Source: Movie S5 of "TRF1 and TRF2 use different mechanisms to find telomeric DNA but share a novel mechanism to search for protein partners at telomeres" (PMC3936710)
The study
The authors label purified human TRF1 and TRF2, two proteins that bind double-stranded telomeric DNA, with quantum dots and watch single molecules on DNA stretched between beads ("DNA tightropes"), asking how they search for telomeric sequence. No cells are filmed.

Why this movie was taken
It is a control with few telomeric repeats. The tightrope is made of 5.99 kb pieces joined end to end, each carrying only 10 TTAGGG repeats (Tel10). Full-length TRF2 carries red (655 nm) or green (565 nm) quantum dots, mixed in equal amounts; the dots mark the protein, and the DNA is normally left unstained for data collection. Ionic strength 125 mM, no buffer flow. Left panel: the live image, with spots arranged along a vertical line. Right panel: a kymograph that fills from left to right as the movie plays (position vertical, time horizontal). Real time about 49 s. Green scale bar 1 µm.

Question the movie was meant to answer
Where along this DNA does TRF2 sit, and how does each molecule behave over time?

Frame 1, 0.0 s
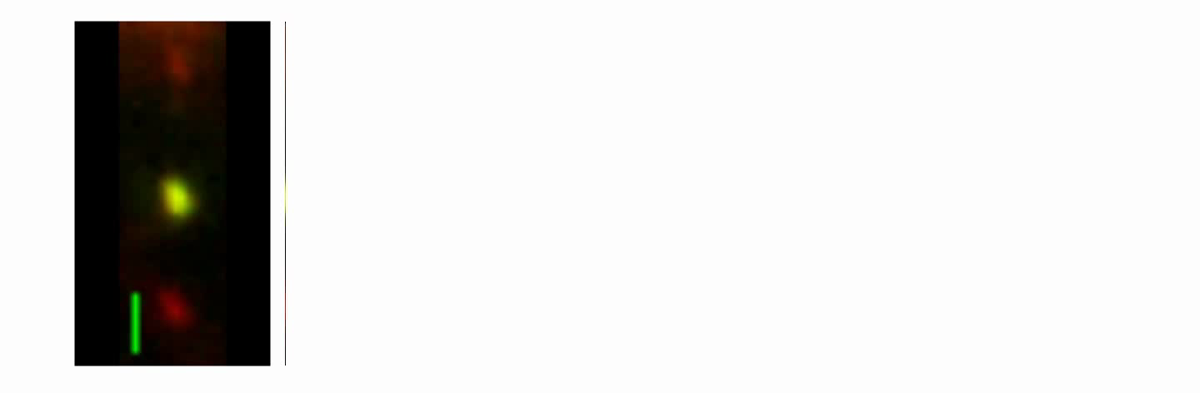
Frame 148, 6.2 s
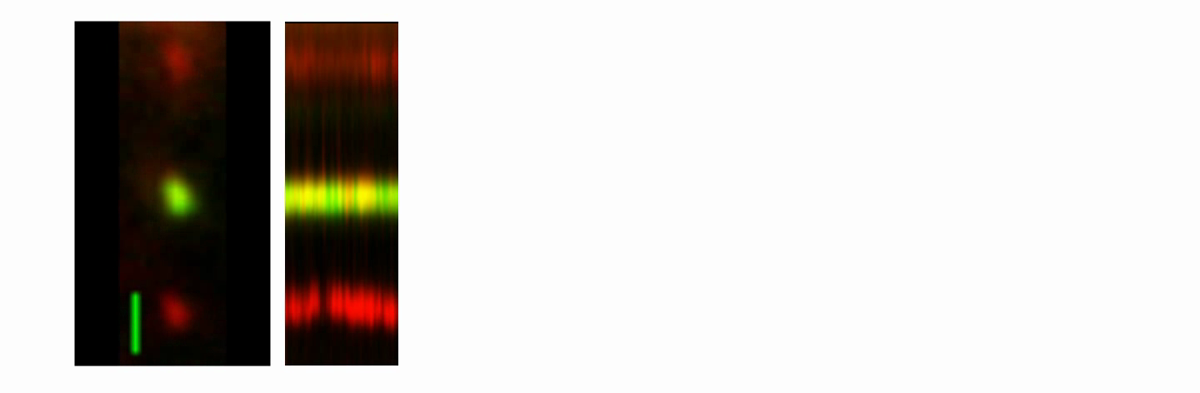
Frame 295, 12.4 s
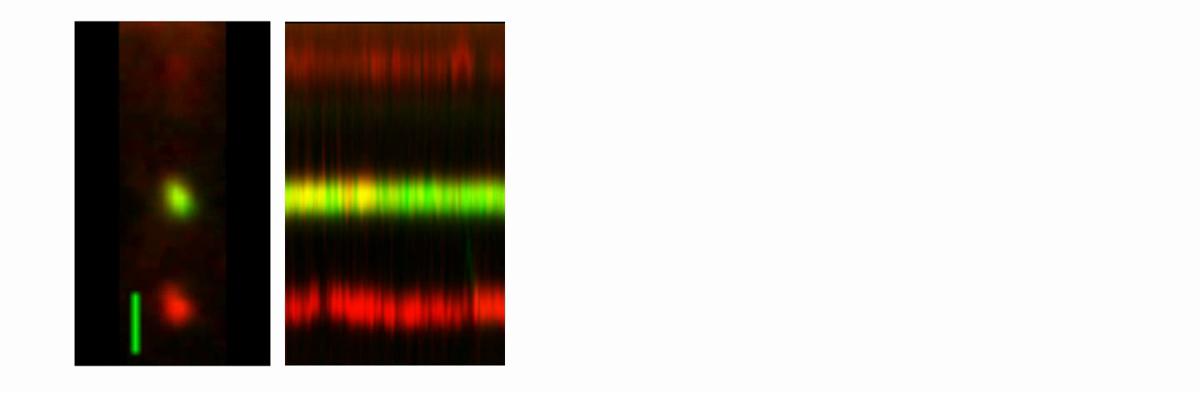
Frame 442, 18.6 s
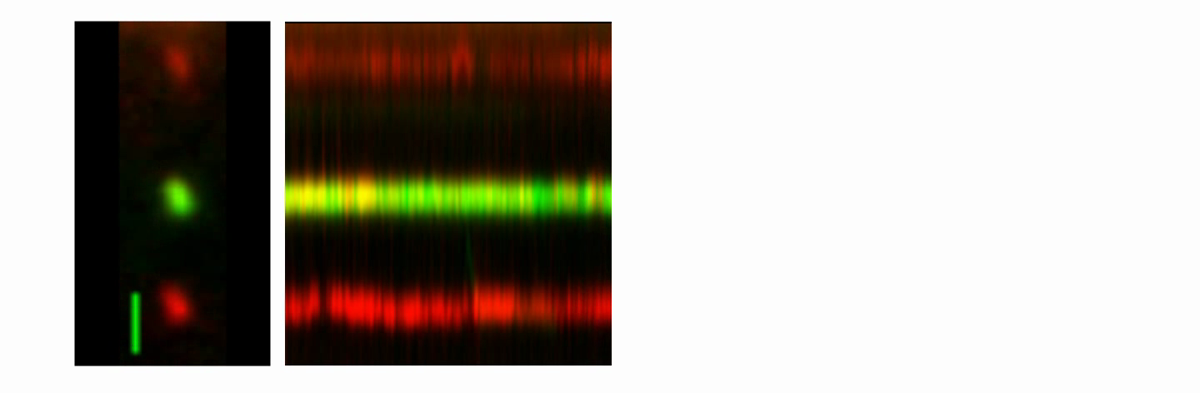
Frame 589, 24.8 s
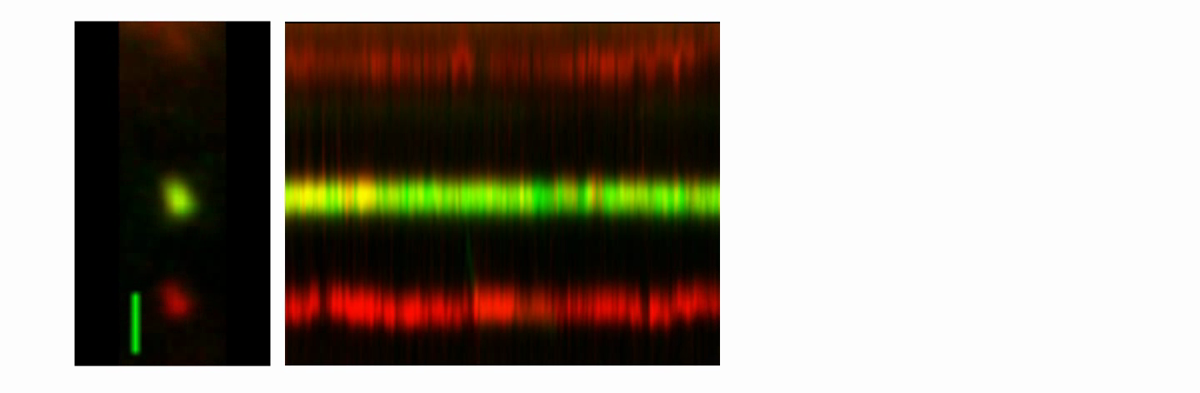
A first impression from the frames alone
A 565 nm TRF2 runs about 1.1 µm along DNA in one fast, one-way pass and stops where another TRF2 already sits. Seen: a faint, compact 565 nm spot appears near 10.15 s, leaves a smooth single diagonal in the kymograph, reaches the lower complex near 10.9 s, stays about 4.4 s and vanishes in under 0.1 s. Established: thermal one-dimensional diffusion normally gives a jagged, reversing track. Inference: if read as diffusion, the run gives roughly x²/2t = 0.8 µm²/s. That is fast for a dot-carrying protein tracking the helical groove, so hopping or loosely bound gliding is more likely than rotation-coupled sliding. The run ends at an occupied site rather than passing it, so a Tel10 tract, the resident TRF2, or both may capture scanning molecules. It is one event, and its directionality could be chance or residual liquid motion.

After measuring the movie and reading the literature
A labelled telomere protein slides to an occupied site
Once in this movie, a single dot-labelled protein appears on bare DNA, travels about 1.1 micrometres in under a second to a spot where another protein already sits, and stays about four seconds; the paper already plots the same kind of behaviour on this DNA.

Tests that could not be run come first: salt dependence, arrivals at empty against occupied tracts, and repeat-free DNA. With one arrival, neither hopping nor capture by the resident can be shown.

The event itself is real. A compact green spot appears on the DNA between the middle and lower complexes near 10.2 s, moves 1.11 um to the lower complex in 0.76 s, stays about 4.4 s and vanishes. It is the only such spot in the gap in the whole movie. The middle complex loses no green, so landing from solution is more likely than transfer.

Two parts of the claim weaken. First, one-way: an earlier spot in frame 241, matched by only 2 of 512 event-free frames, lies about 0.5 um further along, so the molecule probably reversed before the run. Second, speed: 0.8 um2/s rests on one net displacement, while the nine steps give 0.10 um2/s, near the published 0.084. Two results go the other way. The nine-step run is straighter than simulated diffusion allows in 99.9% of windows, though it was chosen for being striking. Including frame 241, D rises to 0.25. Other movers in the paper's movies reach 0.07-0.21, and File008 holds one clean run of 1.30 um in 0.8 s. Chance sliding remains the simplest account; a faster mode is not excluded. Flow is unlikely: a test that recovers five injected drifting spots finds no drift.

Arrival at an occupied site is already plotted: Fig S7A shows a green TRF2 crossing repeatedly between Tel10 sites and joining an occupied one.

A caution about the file. At the stated 20 Hz, frame counts give 34.6 s and 36.9 s for File008 and File009, matching legends S1 and S2, and 49.9 s for File012, matching the 49 s of S5. By elimination the present file would be File010, possibly S3 (TRF1 on T270, 86 s). Its lower spot wanders 0.30 um with D about 0.001, above the static Tel10 baseline of 0.00025. Against this, spacing of about 1.9 um fits Tel10 better than T270 at 1.6 um. Unresolved; if S3, the protein is TRF1, the run takes about 1.3 s, and step D falls to about 0.06.

Verdict: one true event, of a kind the source already plots.

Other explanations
1. Fast hopping or gliding (about 20%). For: straight run; the large first step if frame 241 counts; D above the authors' rotation-coupled limit of 0.021 um2/s. Against: the authors' mean values already exceed that limit, which they ascribe to a flexible linker, and they find no rise of TRF2 diffusion with salt. The salt test cannot be run on this one movie.
2. Residual flow (about 4%). Off-DNA green background shows its correlation peak at zero lag; the same test recovers injected spots drifting at the run's speed with as few as 5 added (peak at 8 px). It averages the whole movie, so brief flow at 10 s is not excluded. A reversal in frame 241 also argues against flow.
3. Unbound dot passing by (about 3%). Against: compact, on the line, then 4.4 s at the site; a solution dot later is a broad haze lasting about three kept frames.
4. Dot leaving the middle complex (about 5%). Against: no green loss.
What stopped it (tract, resident, or both) cannot be separated from one arrival.

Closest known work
PMC3936710 (opened, the source): same protein, DNA and kind of event in Fig S7A; what is left is only the timing of one event. PMC5777247 (passages opened): SA2 on tightropes, unbiased diffusion at D 0.09-0.13 um2/s; it cites SA1 as switching between fast and slow motion on telomeric DNA (Lin 2016, not found by search). PMC4742970 (passages opened): Msh2-Msh3 hops past obstacles, Msh2-Msh6 is largely blocked; different proteins. PMC6895271 (abstract only): XPC-RAD23B shows diffusive, immobile and constrained motion.

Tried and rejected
Origin at the middle complex (no green loss). Flow: first version had no positive control; rerun with injected drift. Rise in lower red on arrival: a similar amplitude occurs at 8-9 s without an arrival. Shift of the resident on arrival: it had already moved. File011 scale bar and spacing in a check were contaminated by the panel edge and not used. File012 tracks jump near static bands, so their D values are rough.

